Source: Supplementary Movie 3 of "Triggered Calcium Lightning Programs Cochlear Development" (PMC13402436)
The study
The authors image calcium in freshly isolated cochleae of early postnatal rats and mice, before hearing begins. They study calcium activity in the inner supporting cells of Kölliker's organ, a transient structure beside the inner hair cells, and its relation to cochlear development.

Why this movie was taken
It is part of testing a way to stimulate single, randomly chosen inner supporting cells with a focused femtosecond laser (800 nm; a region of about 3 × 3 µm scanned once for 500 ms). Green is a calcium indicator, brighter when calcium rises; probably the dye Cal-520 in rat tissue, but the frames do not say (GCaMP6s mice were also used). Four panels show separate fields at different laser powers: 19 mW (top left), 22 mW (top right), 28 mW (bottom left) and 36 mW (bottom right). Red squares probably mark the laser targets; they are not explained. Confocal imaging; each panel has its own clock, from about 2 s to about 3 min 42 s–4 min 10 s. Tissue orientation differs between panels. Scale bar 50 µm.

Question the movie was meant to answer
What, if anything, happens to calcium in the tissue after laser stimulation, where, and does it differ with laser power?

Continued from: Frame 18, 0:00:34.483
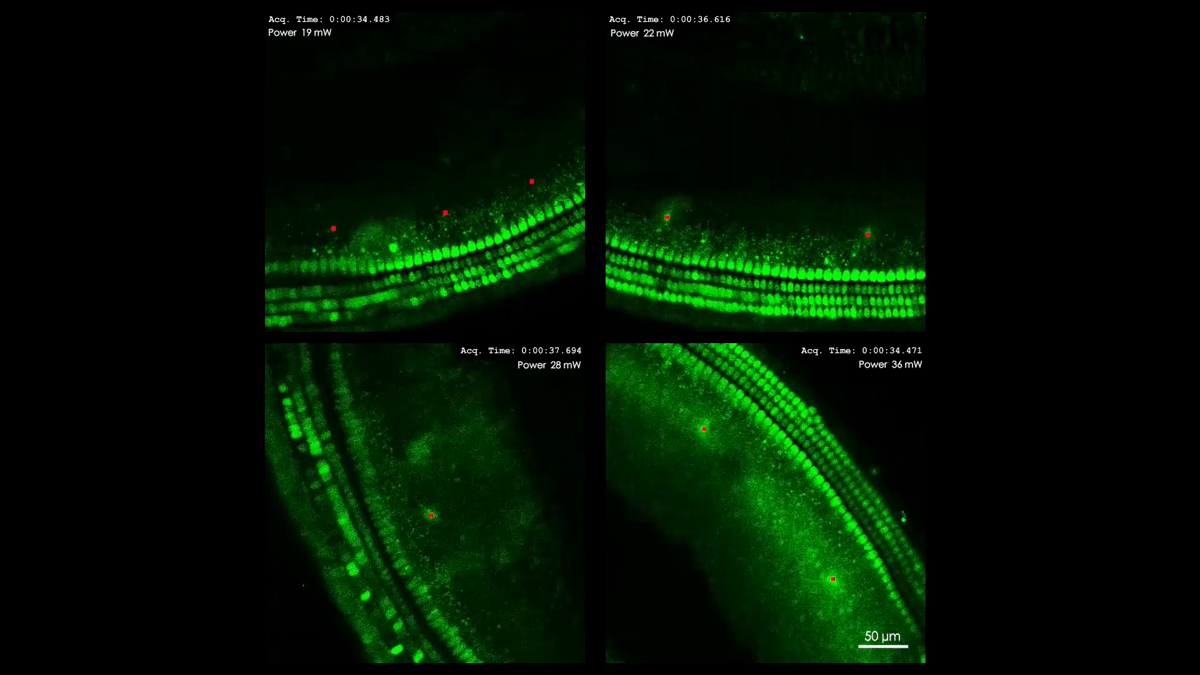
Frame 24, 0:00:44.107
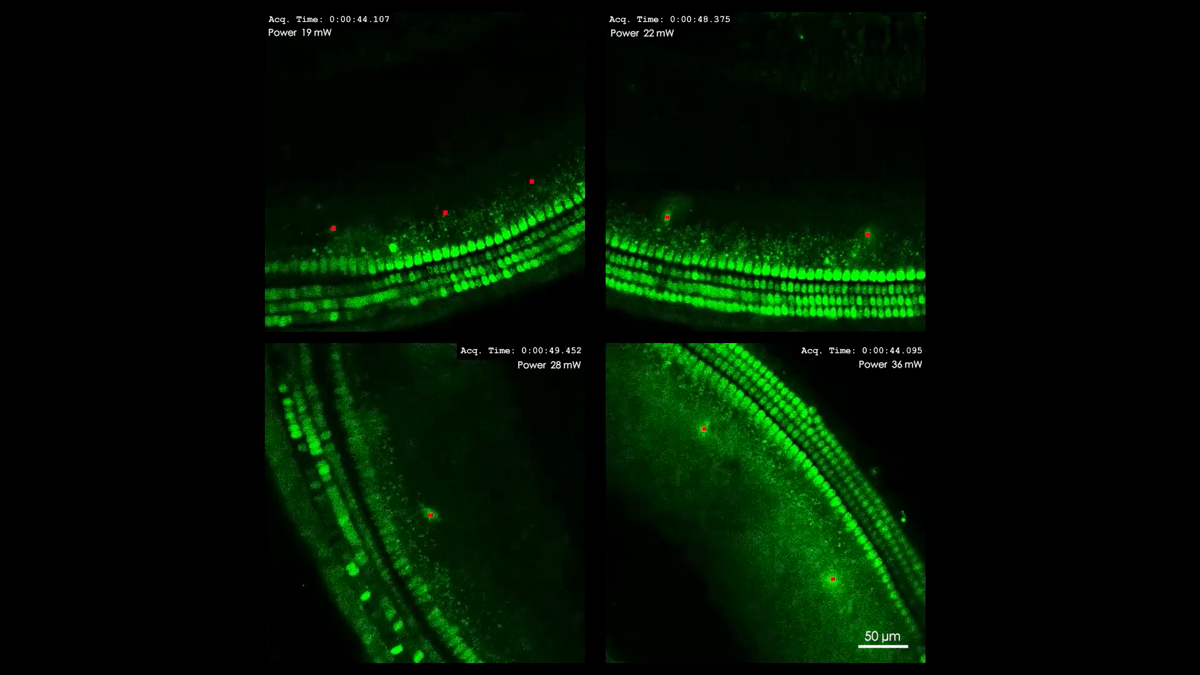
The supporting cells recruited at 28 mW have returned almost to rest, while the struck cell stays bright. By about 44 s on that panel's clock, the outer rim and the later patch had nearly faded, so the patch was a brief event and not a second wave. From about 45 s, a weak untargeted patch appeared beside the inner hair cells, roughly 100 µm from the target, probably as spontaneous activity.

At 36 mW, the band between the targets dimmed further, but cells around the earlier-fading target brightened slightly and broadly after about 41 s. That may be weak renewed store release. Halos persist at both targets, still consistent with leak, injury or photodamage fluorescence.

At 22 mW, calcium rose again on the hair-cell side of one target, reaching toward the inner hair cells at about 39–44 s, then faded. A lingering signal may have triggered a few neighbours late, or this was spontaneous.

At 19 mW the small spontaneous wave travelled about 30 µm farther along the hair cells while dimming, and reached the cells beside the leftmost target by 44 s. It came from elsewhere, so this is not a response to the laser; no target there has started activity of its own. Inner hair cells show no clear change.

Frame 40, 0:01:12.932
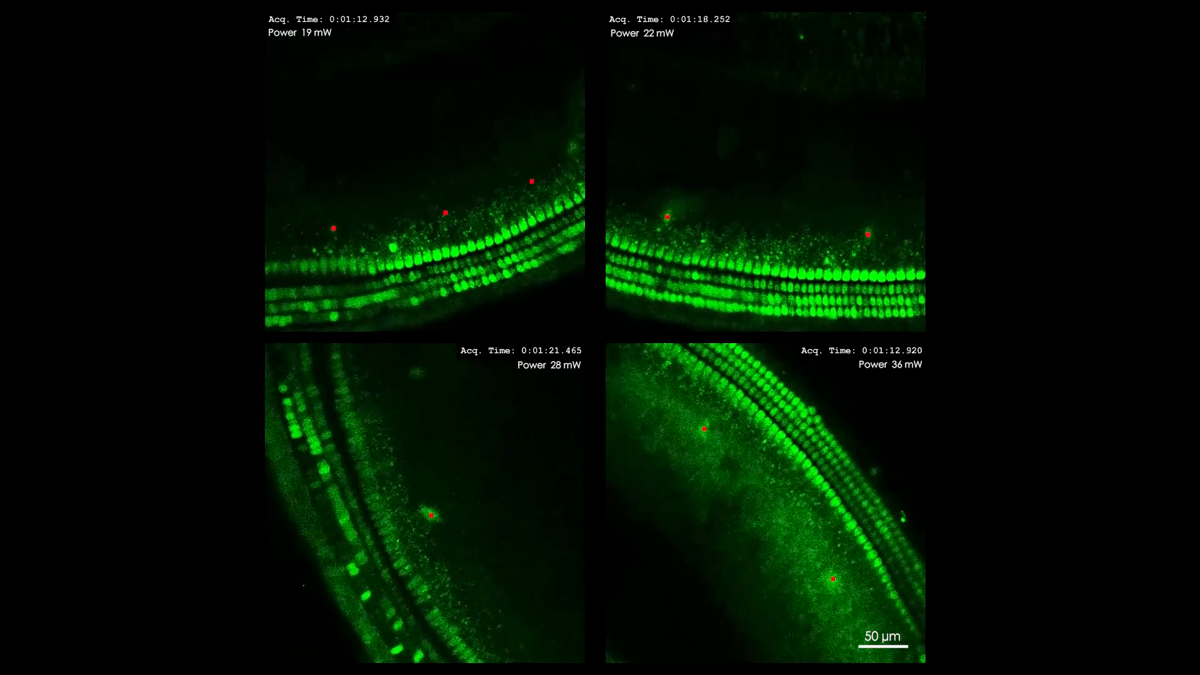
At 36 mW, the recruited supporting cells are cycling calcium rather than returning to rest, which corrects my reading of the dimming as simple recovery. Kölliker's organ brightened around 49–54 s, dimmed by about 59–64 s and rose again by 68–73 s. Repeated store release about every 20 s would fit, probably sustained by lingering ATP or the leaking struck cells, though two cycles could be spontaneous. Cells beside the struck ones peaked some 2–4 s later than cells 40–60 µm away, so the cycles do not simply radiate from the targets.

At 28 mW the struck cell stays bright without reigniting its territory; an untargeted patch about 40 µm away came and went within about 15 s.

At 22 mW, calcium rose again around one target, across about 45–50 µm by 58–62 s: a small, weak wave centred on the struck cell. A second patch, 50–60 µm across, lay beside the other target and another roughly 90 µm from any target; all then faded. The remote one suggests spontaneous activity, though delayed laser effects remain possible near the targets.

At 19 mW, patches arose only away from the silent targets, so that tissue remained excitable. Inner hair cells show no clear change.

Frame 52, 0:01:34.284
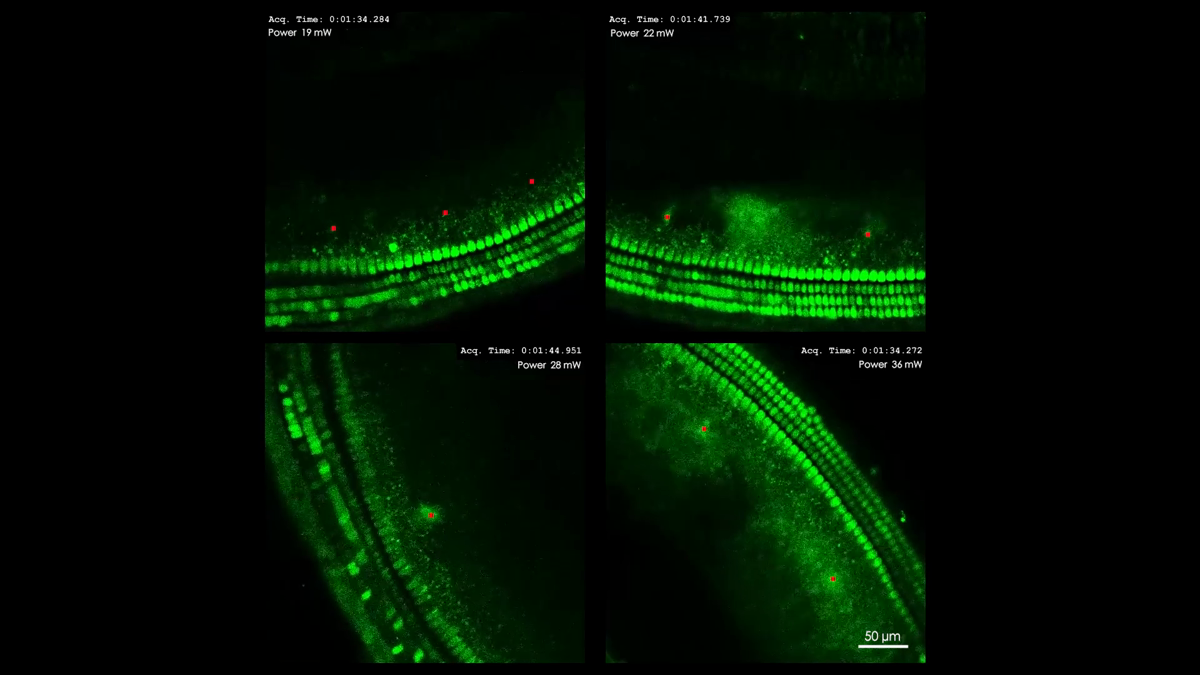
At 36 mW, supporting cells go through a third calcium cycle, making chance spontaneous activity a less likely explanation for the earlier two. The band dimmed by about 79 s, rose again around 84–92 s and was fading by 94 s, some 16–22 s after the previous rise depending on the site. Calcium now rises mainly in two territories around the struck cells, while the zone between them, farther from the hair cells, stays dark. Again the cells beside the targets peak a few seconds after those 40–60 µm away. The struck cells are therefore poor candidates for pacemakers; a lasting ATP source there may instead keep each neighbourhood refilling and releasing its stores at its own pace, though this remains a guess.

At 22 mW, a new untargeted wave began beside the inner hair cells about 80 µm from the nearest target. Roughly 3 s later a separate patch arose deeper in Kölliker's organ, and by about 102 s they had merged across some 60–70 µm. This tissue can clearly propagate waves, so the weak target responses probably reflect insufficient stimulation.

At 28 mW the struck cell stays bright while a remote patch fades. At 19 mW, only faint, brief untargeted patches appear. Inner hair cells show no clear change.

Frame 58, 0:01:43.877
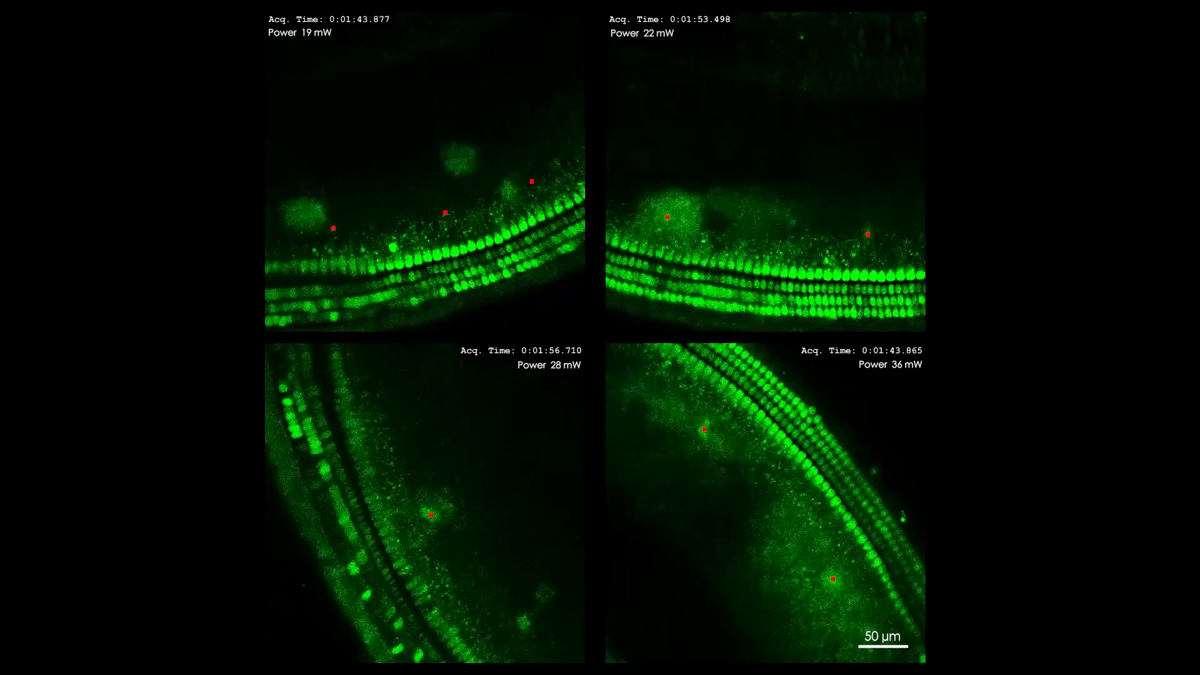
The struck site at 22 mW now starts a full calcium wave, about 100 s after the laser. By 111 s on that panel's clock, calcium had risen in a patch about 25 µm wide at one target; 2.1 s later it spanned about 60–65 µm, a front speed near 8–10 µm/s. It is more than twice as bright as the same site's weak wave near 60 s. The untargeted wave was fading only about 50 µm away, so its ATP may have tipped an already primed cell over threshold, though chance spontaneous activity at that site is possible.

At 36 mW, Kölliker's organ dimmed by 97–101 s, then brightened again by about 103 s, probably beginning a fourth cycle. At 28 mW, a weak wave arose around the struck cell from about 103 s, reaching nearly 60 µm across and the cells beside the hair cells by 111 s, at roughly a third of the first wave's signal. That territory can therefore respond again. Two small patches also arose about 140 µm away.

At 19 mW, three untargeted patches appeared, growing slowly to about 40–50 µm. One lies beside the leftmost target, near a patch seen before stimulation, so it is probably spontaneous. Inner hair cells show no clear change.

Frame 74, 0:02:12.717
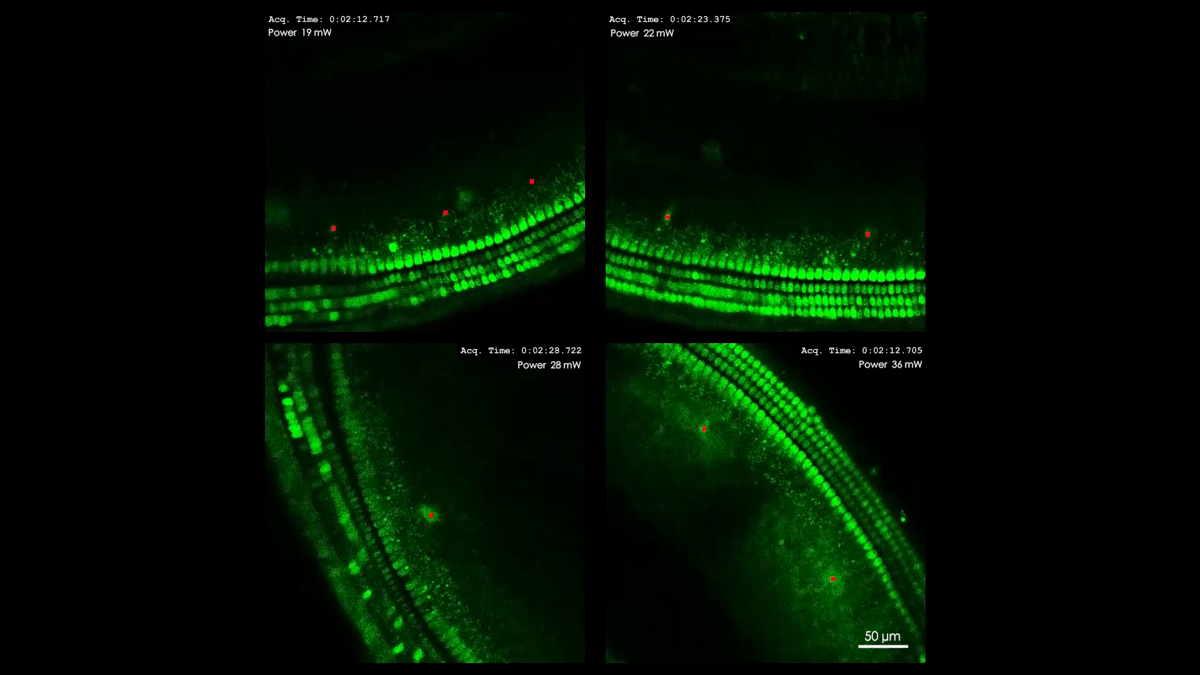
The late wave at 22 mW runs the usual course: recruitment, slowing and recovery. Over 5.3 s calcium spread from about 65 to 95–100 µm across, averaging only about 3 µm/s per front, and met the remains of the untargeted wave. It dimmed by about 123 s and was almost gone by 128 s, leaving a small bright halo at the struck cell. That cell therefore probably has a mild sustained leak or injury, as at higher power, which could have primed the delayed wave.

At 36 mW the fourth calcium rise peaked between 103 and 114 s depending on the site and dimmed by about 119 s. A fifth followed at about 125–127 s, in patches within both territories some 35–55 µm from the struck cells, where calcium peaked 40–50% above the following trough. The cycle continues but has shortened from about 20 s to roughly 15 s and become more local, as if smaller groups of cells now release and refill their stores together.

At 28 mW the struck cell stays bright; two distant patches, one beside the hair cells, grew to about 25–35 µm, then vanished. At 19 mW the three patches died out and two weak, untargeted ones followed, so spontaneous activity continues. Inner hair cells show no clear change.

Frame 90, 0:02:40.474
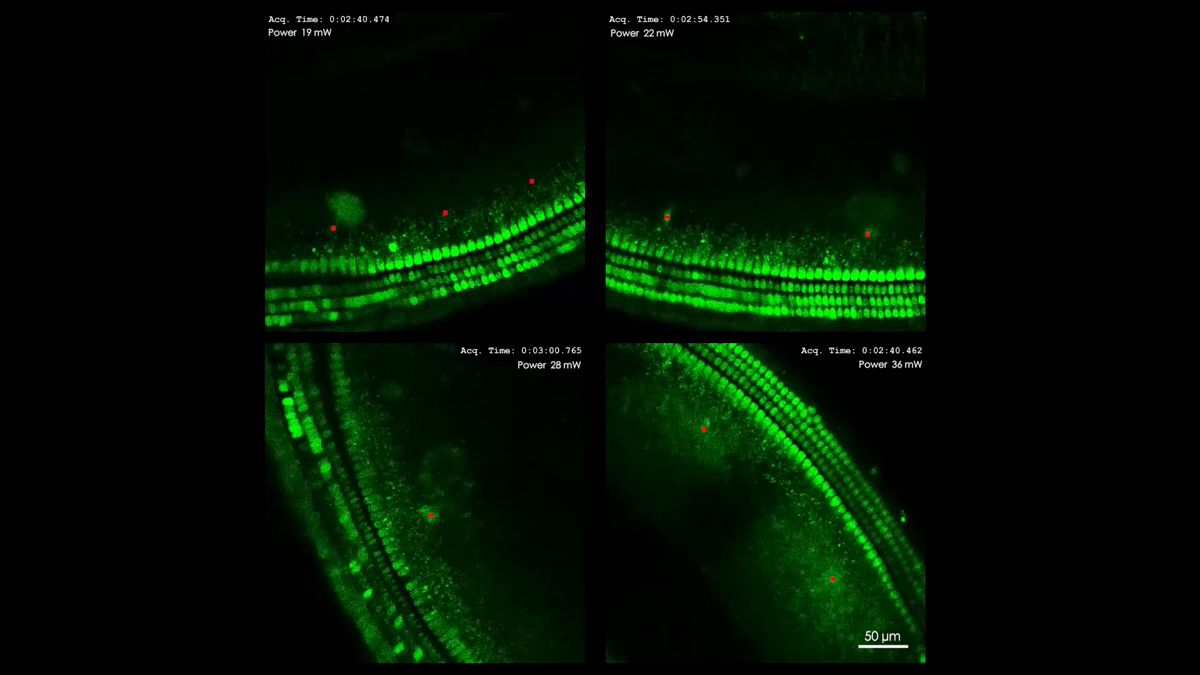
A second struck site at 22 mW now launches a full calcium wave, apparently the target without the marked halo, well over two minutes after the laser. By 153 s on that panel's clock calcium had risen across about 30 µm around it; 6.4 s later it spanned roughly 50 µm along Kölliker's organ and 75 µm across it, reaching the inner hair cells. Calcium cleared first on the hair-cell side and was nearly gone by 174 s. A lasting mild disturbance could make such sites prone to firing, but remote patches also arose, so spontaneous activity remains possible.

At 28 mW, a second weak wave spread about 60 µm around the struck cell at 153–160 s. A separate patch about 45 µm away then grew to 35–40 µm and dimmed from its centre, leaving a faint ring as earlier-recruited cells recovered first; two remote patches also came and went.

At 36 mW, supporting cells in both territories keep cycling, with peaks near 139 and 151 s. The interval is now about 12–13 s and the strongest patches still swing by roughly 25–45%. The two territories, some 200 µm apart, peak within about 2 s of each other at these sites, which chance or a shared signal could explain.

At 19 mW, a patch beside the leftmost target grew to about 35–40 µm within 9 s. Activity near there preceded stimulation, so it is probably spontaneous. Inner hair cells show no clear change.

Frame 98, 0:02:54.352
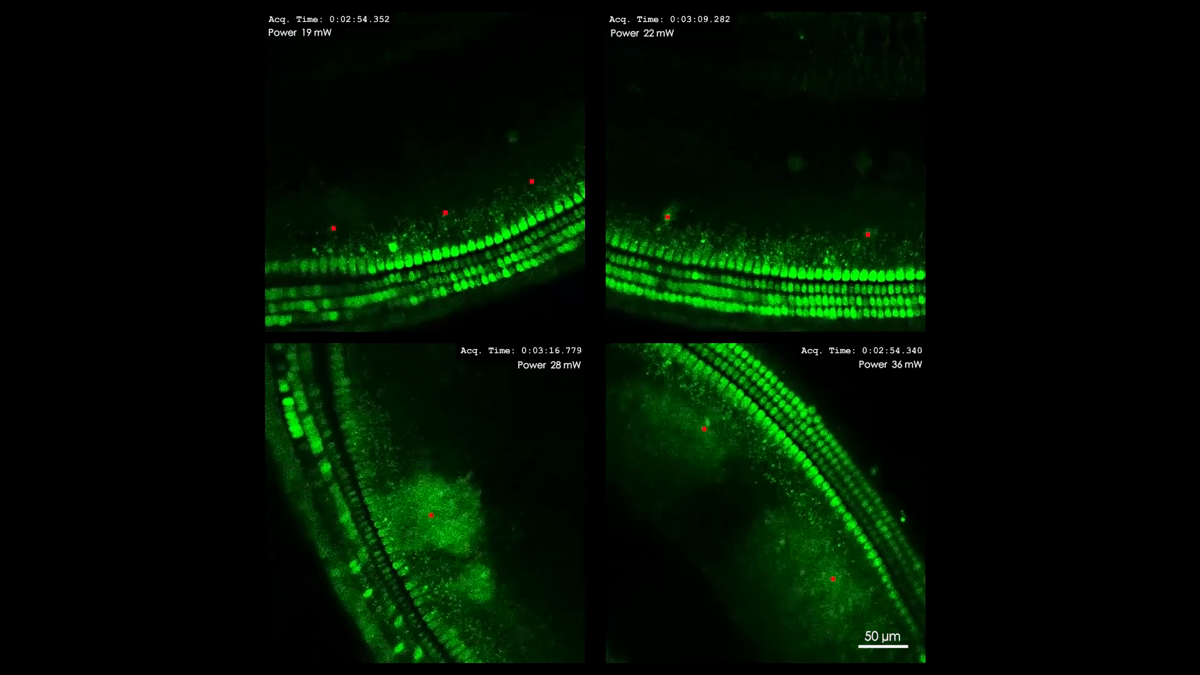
The struck 28 mW cell reignites its surroundings strongly, nearly three minutes after the laser. Its halo stayed small until about 186 s on that panel's clock. Calcium then spanned about 30 µm by 188 s, 75 µm by 195 s and 80–100 µm by 197 s, reaching the cells near the inner hair cells. Each front averaged about 4 µm/s. After the two weak waves here, supporting cells had recovered enough to fire almost as strongly as at first. A sustained leak probably keeps the site near threshold, though chance spontaneous firing is possible. Two patches arose about 85 µm away before the wave could reach them: one faded, the other grew to 30–35 µm and now nearly meets the wave.

At 36 mW, calcium peaks again at about 164–166 s in the strongest patches of both territories, about 13 s after the last peak, so the cycling goes on although the territories are dimmer overall. At 22 mW the late wave has cleared, leaving two small patches about 75 µm or more from the nearest target. At 19 mW the patch by the leftmost target died out and a one-cell-sized spot appeared far from it, both probably spontaneous. Inner hair cells show no clear change.

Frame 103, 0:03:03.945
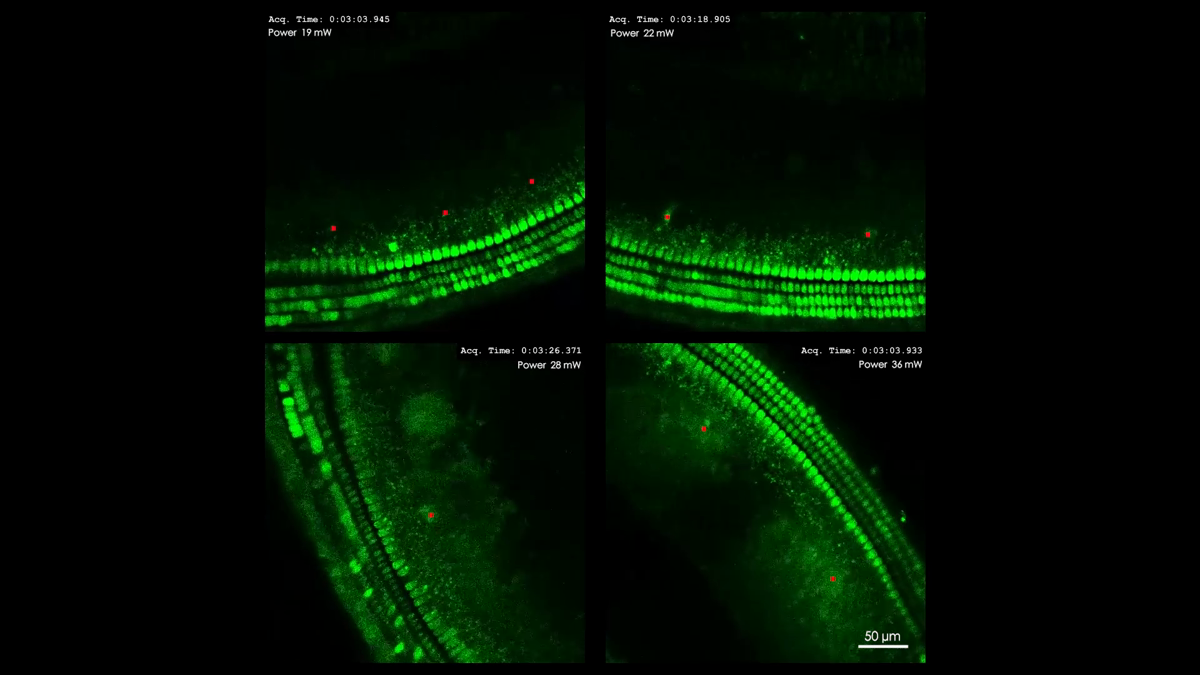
The reignited 28 mW wave follows much the same course as the first: supporting cells recruit one another, slow, then clear calcium within about 20 s of onset. It merged with the untargeted patch beside it by about 200 s on that panel's clock. Its front away from the hair cells advanced about 15 µm in 3 s, then slowed while the territory dimmed. By 206 s only a faint rim and the halo at the struck cell remain, so the late-recruited edge again recovers last and the site's disturbance persists.

Between 200 and 202 s, calcium rose in a separate patch about 100 µm from the target, still clear of the front. It grew from about 35 to 55 µm in 4.3 s while dimming. Diffusing ATP may have triggered it ahead of the wave, but spontaneous release is equally plausible.

At 36 mW, calcium stays raised and keeps cycling: the strongest patches in both territories peak together at about 176 s, some 10–13 s after the last peak, then dim. The small patches at 22 mW and the remote spot at 19 mW faded, while one 22 mW target keeps its halo. Inner hair cells show no clear change.

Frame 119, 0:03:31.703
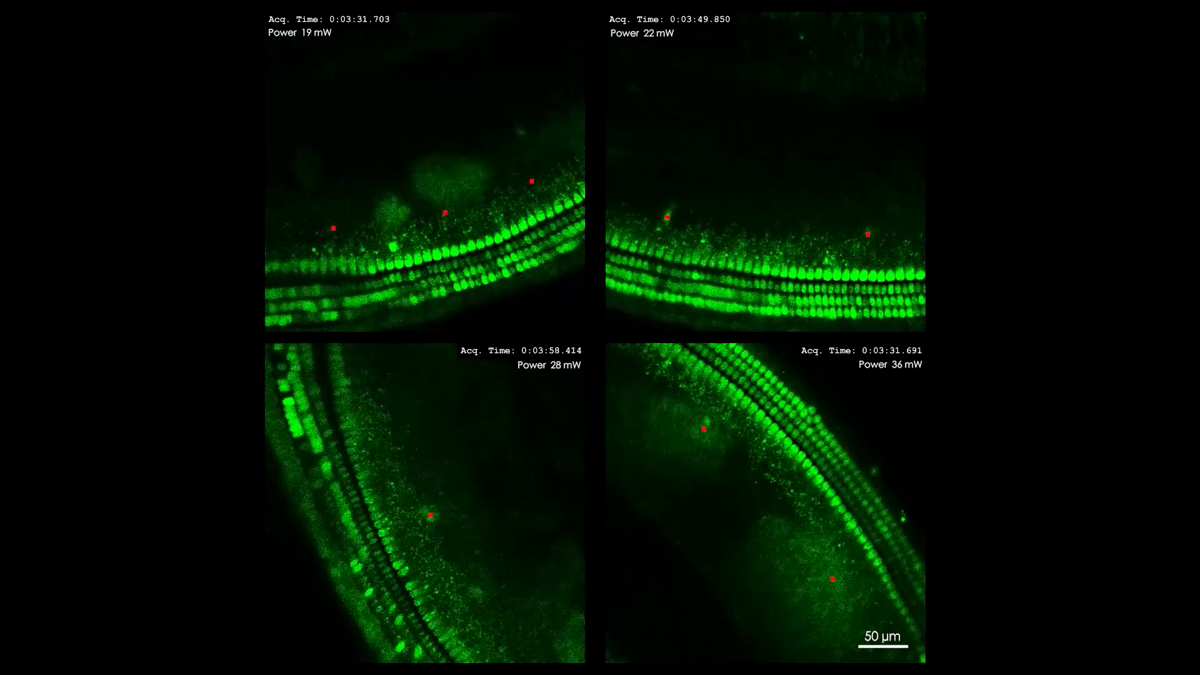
At 19 mW, the supporting cells now generate their largest wave so far, yet it begins away from the struck cells. Calcium was raised across about 20 µm by 198 s, roughly 30 µm from the middle target, and spanned 65–70 µm 5.3 s later (about 4–5 µm/s per front). It then nearly stopped and dimmed, probably as ATP fell too low to recruit more cells. A second patch followed nearby, growing to about 40 µm. This is probably spontaneous, and shows that the silent targets do not reflect an inability to propagate waves.

At 22 mW, patches appeared on both sides of the target without the marked halo by 205 s. That target's own calcium then spread from about 20 to 35 µm between 206 and 211 s before fading. ATP from neighbours may have triggered it.

At 28 mW, a patch roughly 80 µm from the target grew to about 55 µm in 4.3 s, then expanded as a ring some 75–80 µm across and vanished, its centre clearing first; the struck cell did not reignite its territory. At 36 mW, both territories stay raised and peak three more times, near 189, 199 and 210 s, keeping a rhythm of about 10–12 s while most swings shrink. Inner hair cells show no clear change.

